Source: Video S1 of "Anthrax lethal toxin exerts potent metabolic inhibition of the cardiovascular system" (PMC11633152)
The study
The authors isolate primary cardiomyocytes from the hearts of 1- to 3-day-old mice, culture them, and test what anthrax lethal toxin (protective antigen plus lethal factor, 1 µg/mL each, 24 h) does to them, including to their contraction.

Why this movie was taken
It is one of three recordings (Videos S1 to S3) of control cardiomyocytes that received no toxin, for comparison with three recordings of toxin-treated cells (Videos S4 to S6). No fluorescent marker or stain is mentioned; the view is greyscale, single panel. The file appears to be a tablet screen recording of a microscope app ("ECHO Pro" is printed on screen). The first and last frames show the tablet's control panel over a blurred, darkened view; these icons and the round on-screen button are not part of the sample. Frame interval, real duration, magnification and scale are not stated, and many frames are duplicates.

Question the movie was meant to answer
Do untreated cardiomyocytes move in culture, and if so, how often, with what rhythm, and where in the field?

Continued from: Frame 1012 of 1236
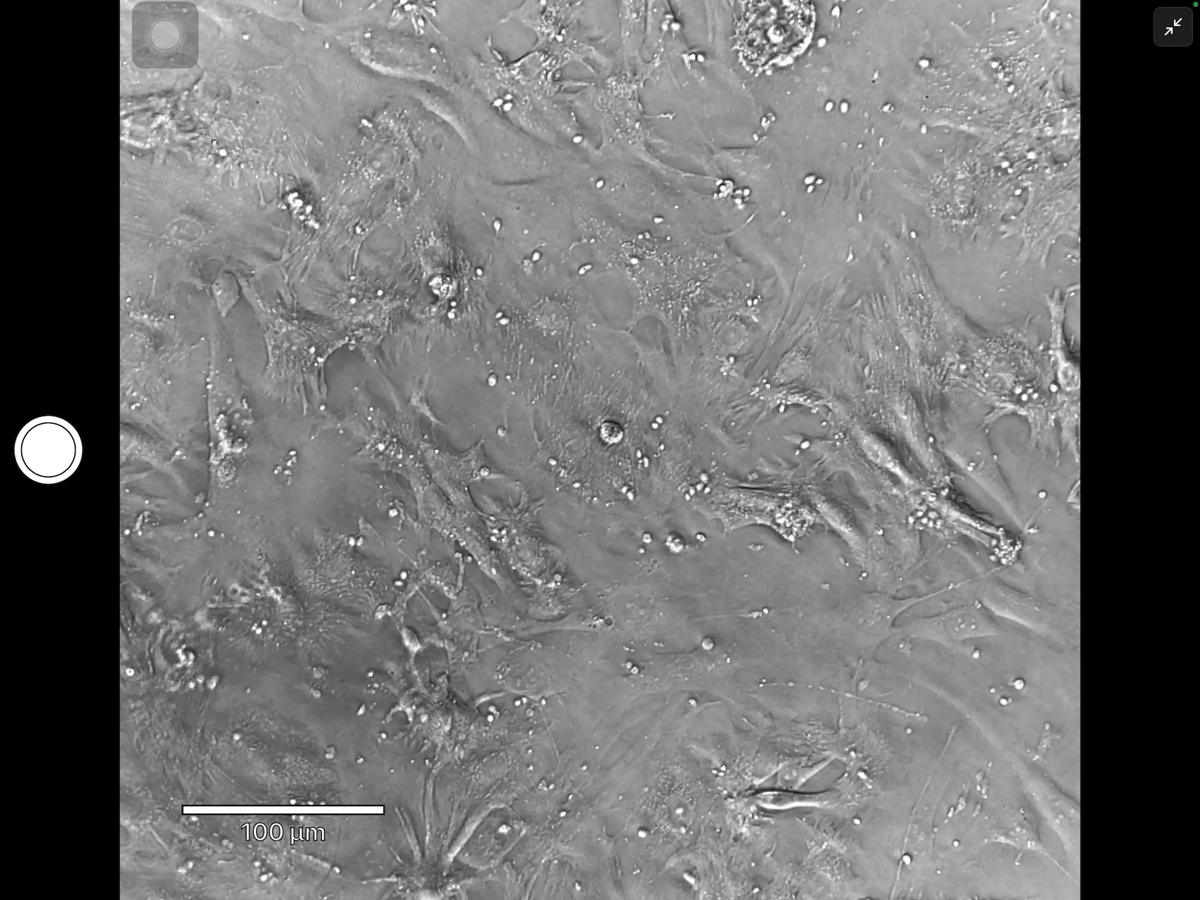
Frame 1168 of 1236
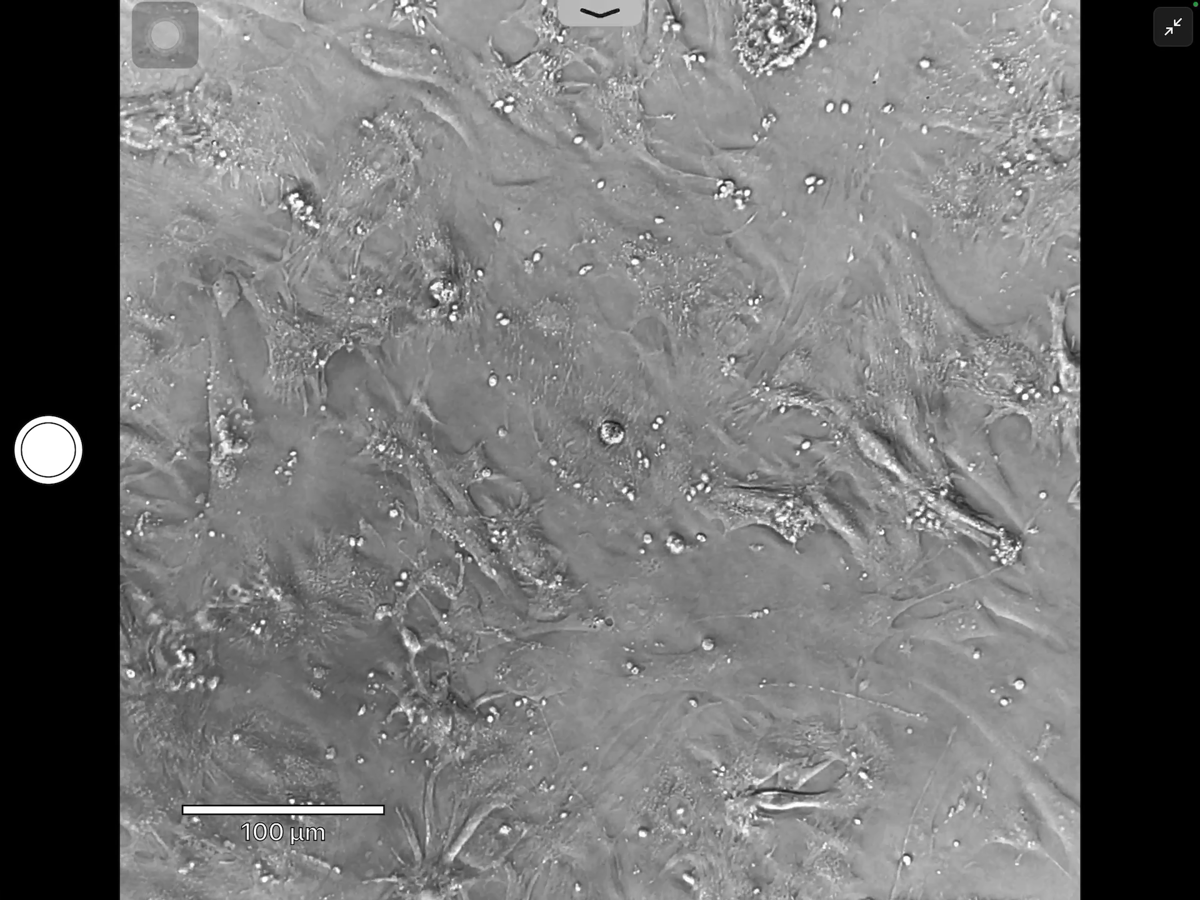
The heart cells are still beating together, about ten times in this interval, and end it attached, spread and in place. The strand's spindle-shaped body and the fibre-filled flat cell each move nearly 3 µm per beat, cells left of the central round body just under 2 µm, and loose bodies about 0.2 µm.

The interval shortens a little: until about 1010 the cells beat every 15 to 16 frames, and then every 13 to 15. Every patch keeps to the quicker beat, as expected if one pacemaker drives them and its rate rises slightly, for example with warming or handling. Without a clock, a change in the recording's frame timing would look the same.

From about 1120 the whole field is jolted several times by up to 1 or 2 µm, loose bodies included. The dish or stage was probably touched, since a tablet handle comes on screen soon afterward. The beat continues through these jolts but is harder to follow.

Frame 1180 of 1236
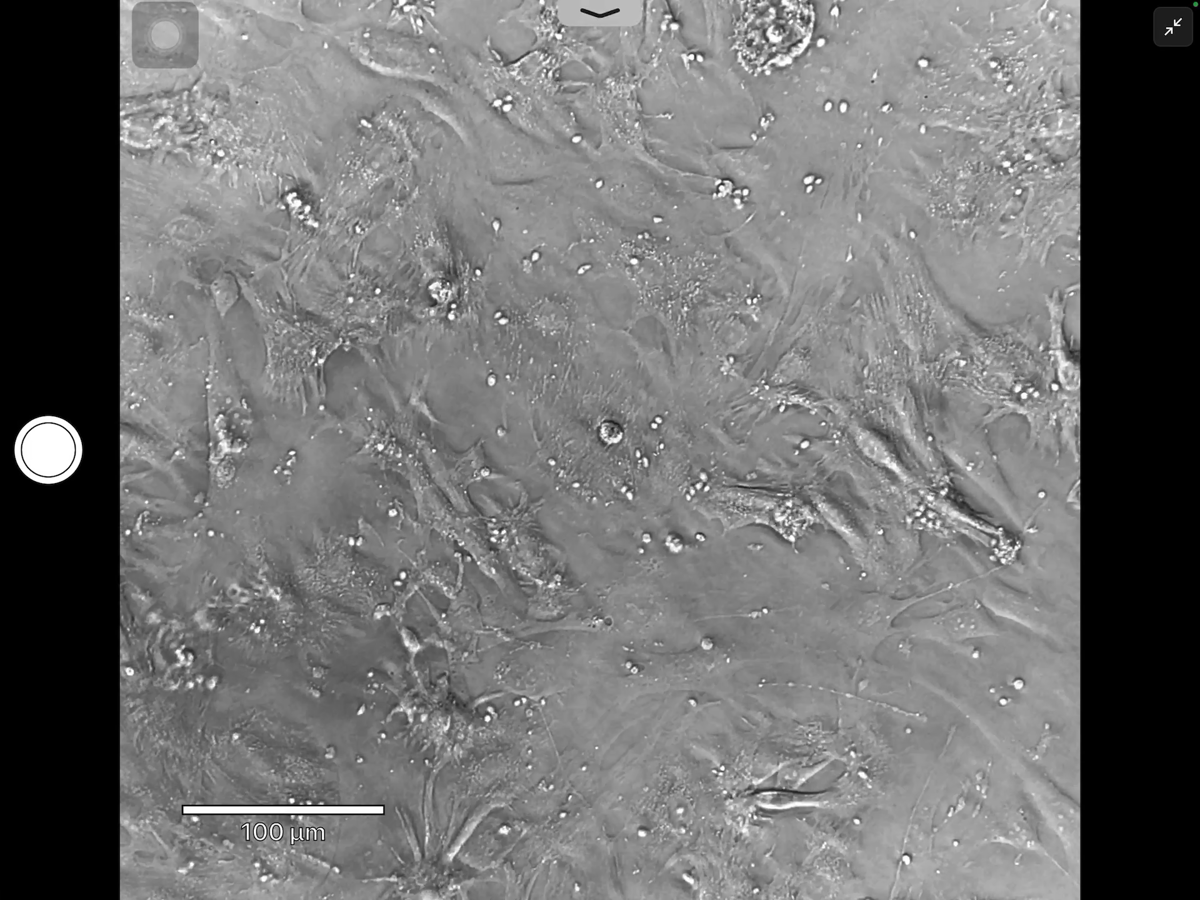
The heart cells make one complete beat that can be followed from stroke to return. At the strand, the spindle-shaped body is drawn about 2 µm toward the strand's fixed far end over the first half of the interval, then returns by about the same distance within the next few frames. This is the last contraction in clear view: a rise in calcium lets myosin shorten the cell against its anchor, and as the calcium is cleared the cell springs back.

The whole field, loose bodies included, slides by a little under 1 µm over the same interval. That uniform slide can't explain a local movement that reverses, and it is smaller than the stroke.

The beat is not confined to the strand. A cell above and left of the central round body moves more than 1 µm and returns with the same timing, so cells more than 200 µm apart contract together even now.

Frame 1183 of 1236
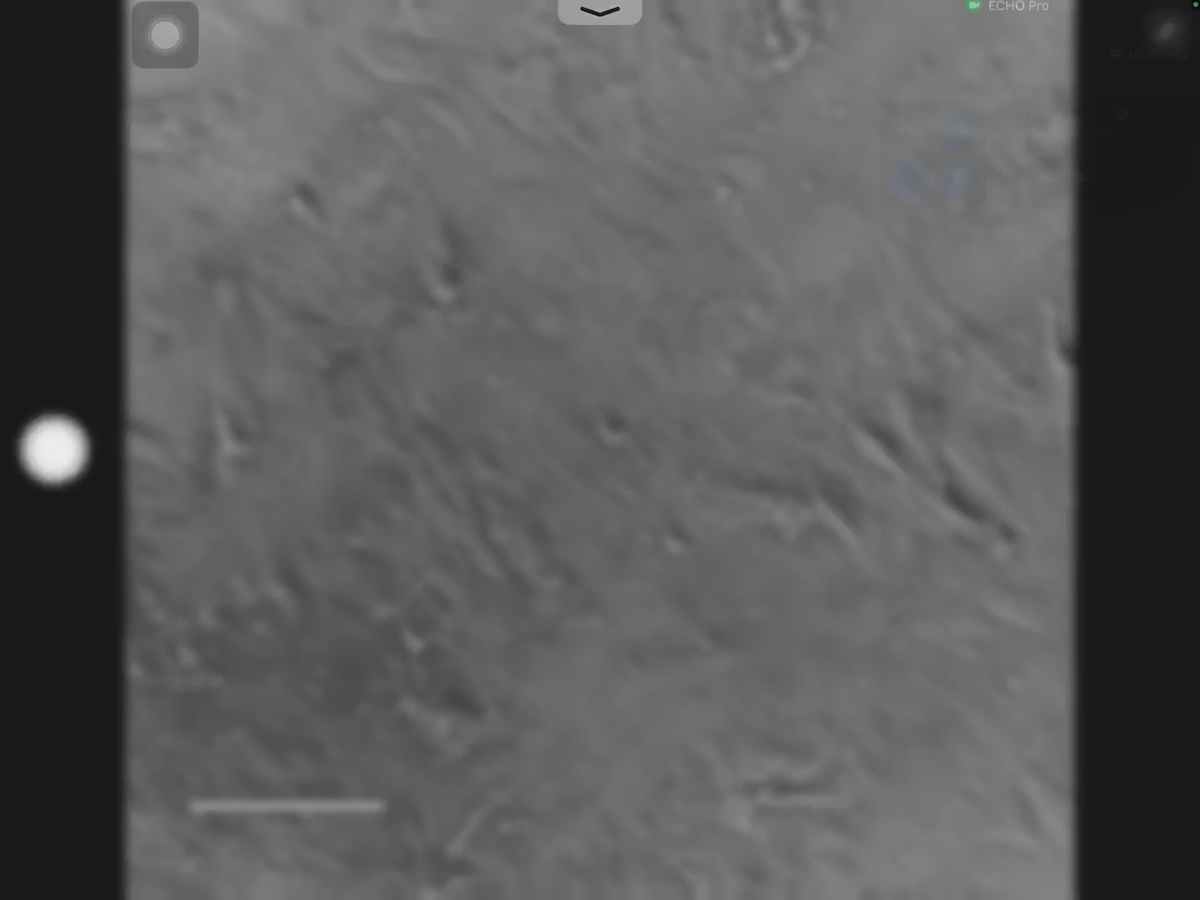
The heart cells drop out of readable view as the tablet's control panel opens and blurs the culture, so the lost granules, fibres and loose bodies are not cell loss or relaxation. The thick strand, the central round body and the lower slender cell still show as soft shadows close to where they were. The sheet is therefore probably still attached, but a stroke of 2 or 3 µm could no longer be seen.

Nothing suggests that the rhythm stopped: the beat was regular and shared across separate patches of the sheet up to the last clear frame, and only the view ends here. For this untreated culture the clear part of the recording holds about 60 contractions, each followed by full relaxation, so the contractile machinery, the calcium cycling and probably the electrical coupling were all working.

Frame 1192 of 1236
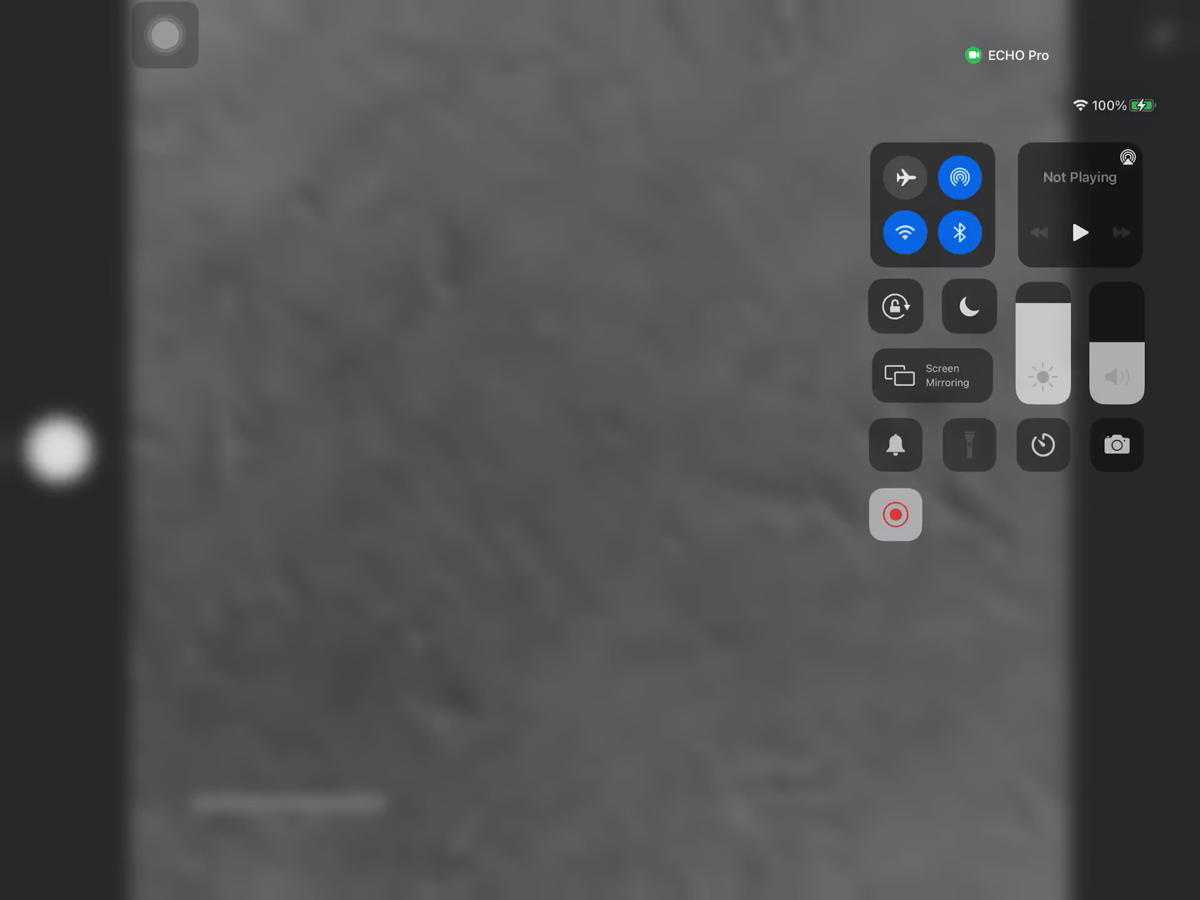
The heart cells can no longer be assessed: the control panel now covers the junction between the strand and the fibre-filled flat cell, and the blur erases the rest of the sheet. The strand's lower end and a few thick bodies persist as soft shadows in the same places, so nothing suggests detachment, but contraction and rest can't be told apart.

The untreated baseline is already set by the clear frames: an attached, spread sheet that beats regularly, with small strokes of 1 to 3 µm at many places sharing one interval. The strokes are probably small because firm adhesions and a rigid dish resist shortening, not because the contraction is weak, but force was not measured. For a comparison with toxin-treated cells, the useful readouts are the evenness of the interval and how far across the sheet it is shared.

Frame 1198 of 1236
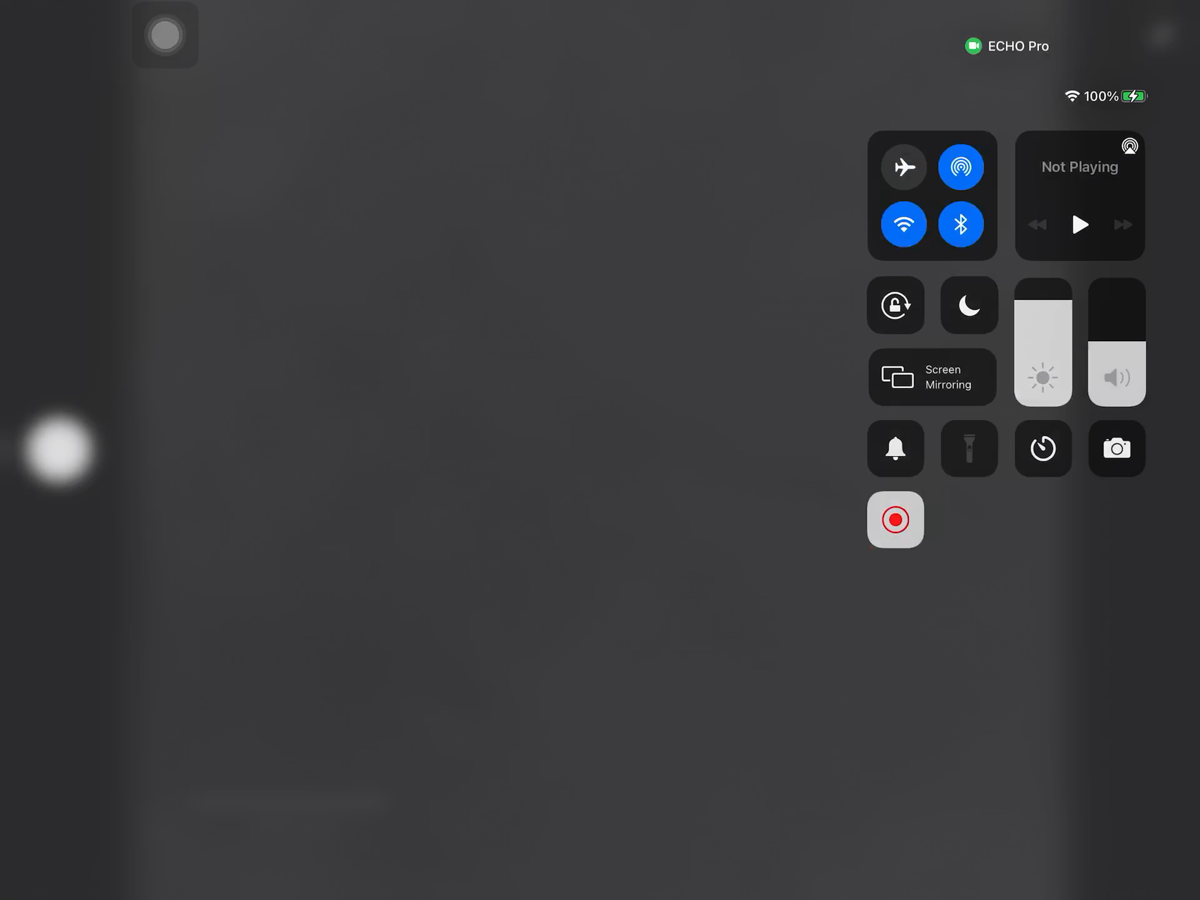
The heart cells give no further evidence about beating, because the control panel's blur and dimming now hide them completely. The strand's lower end and the other thick bodies still cast soft shadows in the same places early in this interval, then fade together within about three frames, along with the scale bar. Cells that were dying or detaching would go one by one and leave the bar untouched, so this loss says nothing about their health.

The untreated baseline stays as it was in clear view: a sheet beating at one steady interval, with the largest strokes at the strand and the fibre-filled flat cell. Contraction is probably continuing under the panel, but this view could not show it. A comparison with toxin-treated cells should rest on the clear middle of the recording, where dish movement is smallest.

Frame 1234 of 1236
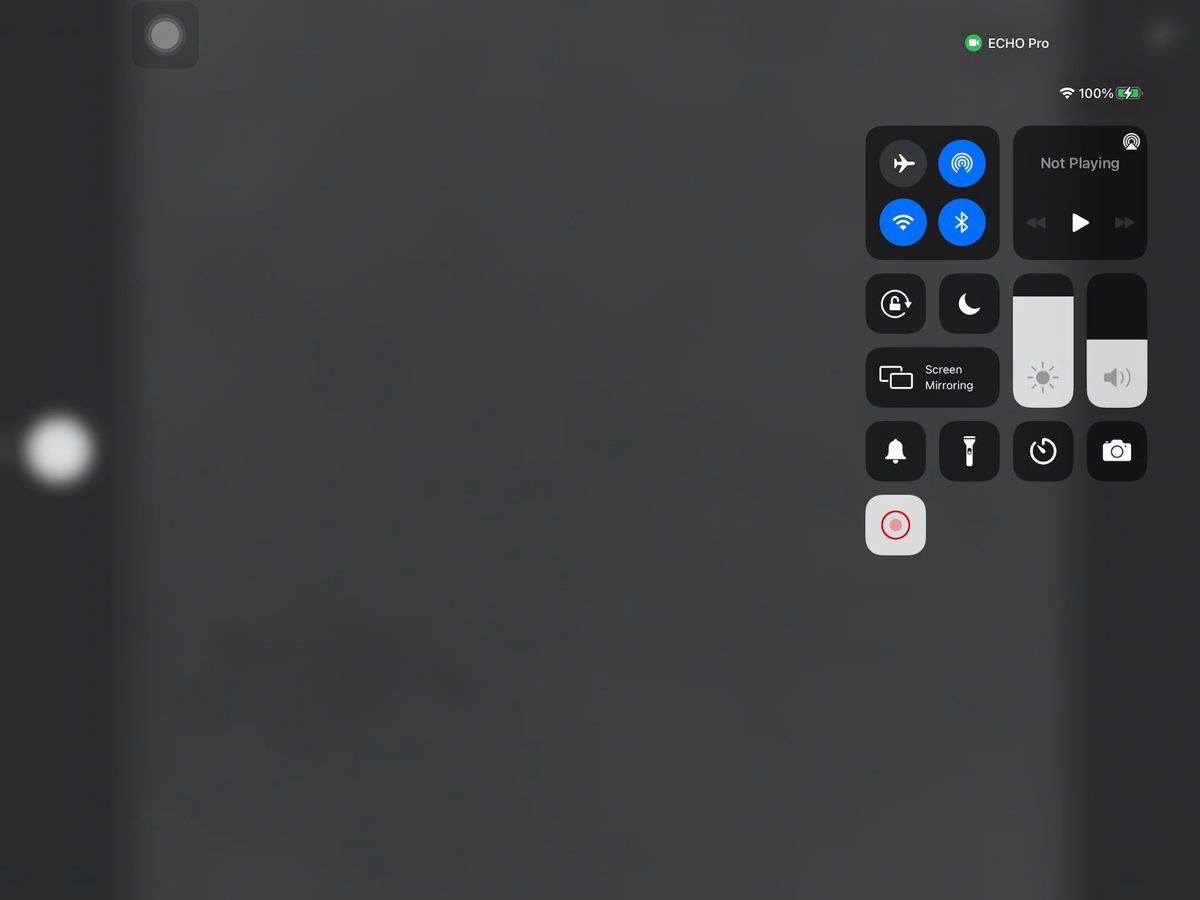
The heart cells stay hidden behind the opaque blur until the recording is about to stop, so this interval says nothing about beating, rest or attachment. Even the soft shadows of the thick strand are gone, and the faint mottling that remains cannot be matched to any cell.

The untreated baseline therefore rests on the clear part of the movie. There the sheet stayed attached and spread, and beat about 60 times with nearly even spacing, separate patches keeping the same interval and relaxing fully each time. Calcium-driven shortening against firm anchors is the likeliest cause of these 1 to 3 µm strokes, and gap-junction coupling is the likeliest reason they share a rhythm, though neither calcium nor coupling was recorded. The rate in beats per minute remains open, because the recording carries no clock.

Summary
Neonatal cardiomyocytes can beat without outside input: pacemaker currents trigger calcium release, myosin shortens the sarcomeres, and calcium removal relaxes them. Gap junctions can synchronise neighbours, while adhesions resist the stroke. Here, untreated heart cells form an attached, nearly continuous sheet of broad flat cells with thicker spindle-shaped cells among them, and the sheet beats regularly. Without markers, muscle and fibroblasts can't be told apart.

The tablet panel hides the cells until about frame 109, and a held picture until about 124 shows nothing live. The whole culture then jumps about 10 µm and slides back until about 190, and overexposure erases the flat cells near frame 130; none of this is contraction. As the slide ends, beats become readable and continue to the last clear frame, 1180: about 60 contractions, each fully reversed. At the thick strand, a spindle-shaped body is drawn 2 to 3 µm toward the fixed far end, about 3% of the length between them. Other patches move 1 to 3 µm, while loose bodies move about 0.2 µm. The sheet neither detached nor shortened lastingly.

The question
Yes, untreated cardiomyocytes move: they contract and relax rhythmically. How often: about once every 16 frames from about 390 to 1010, then every 13 to 15 frames to about 1125. Between about 270 and 390 the beats come every 28 to 31 frames, but both halves of the stroke stretch too, so recording timing is the likelier cause. Beats per minute cannot be given, because real time is unstated. Rhythm: regular, with a spread of about one frame around an interval of 15 to 16 and no clear missed beat. Where: in many patches across more than half of the field, including the strand, the fibre-filled flat cell, cells left of the central round body, and groups near the edges. They share one interval and keep a fixed timing to one another. Open flat areas and the lower slender cell hardly move.

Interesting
1. Separate patches keep the same interval for dozens of beats, even when it shortens. Coupling through gap junctions, perhaps partly through fibroblasts between the patches, is a good guess; fibroblasts can link beating networks in culture [PMC3123623], and isolated mouse cells have scattered intervals [PMC8178324]. High confidence in the shared interval, moderate in the cause. Test with calcium imaging, a gap-junction blocker, and connexin 43 and troponin staining.

2. Some groups reach their furthest point about a third of a cycle after the strand. Slow conduction or passive recoil could both explain it. Low to moderate confidence, since the frames I could use are coarse for this. Test with fast calcium imaging alongside displacement tracking.

3. The flat cell's parallel fibres fan toward the strand, and the two move partly in opposite directions during a beat. This suggests that each shortens along its own axis against its own anchors; moderate confidence. Test with α-actinin staining, traction force microscopy, and laser cutting of single fibres.

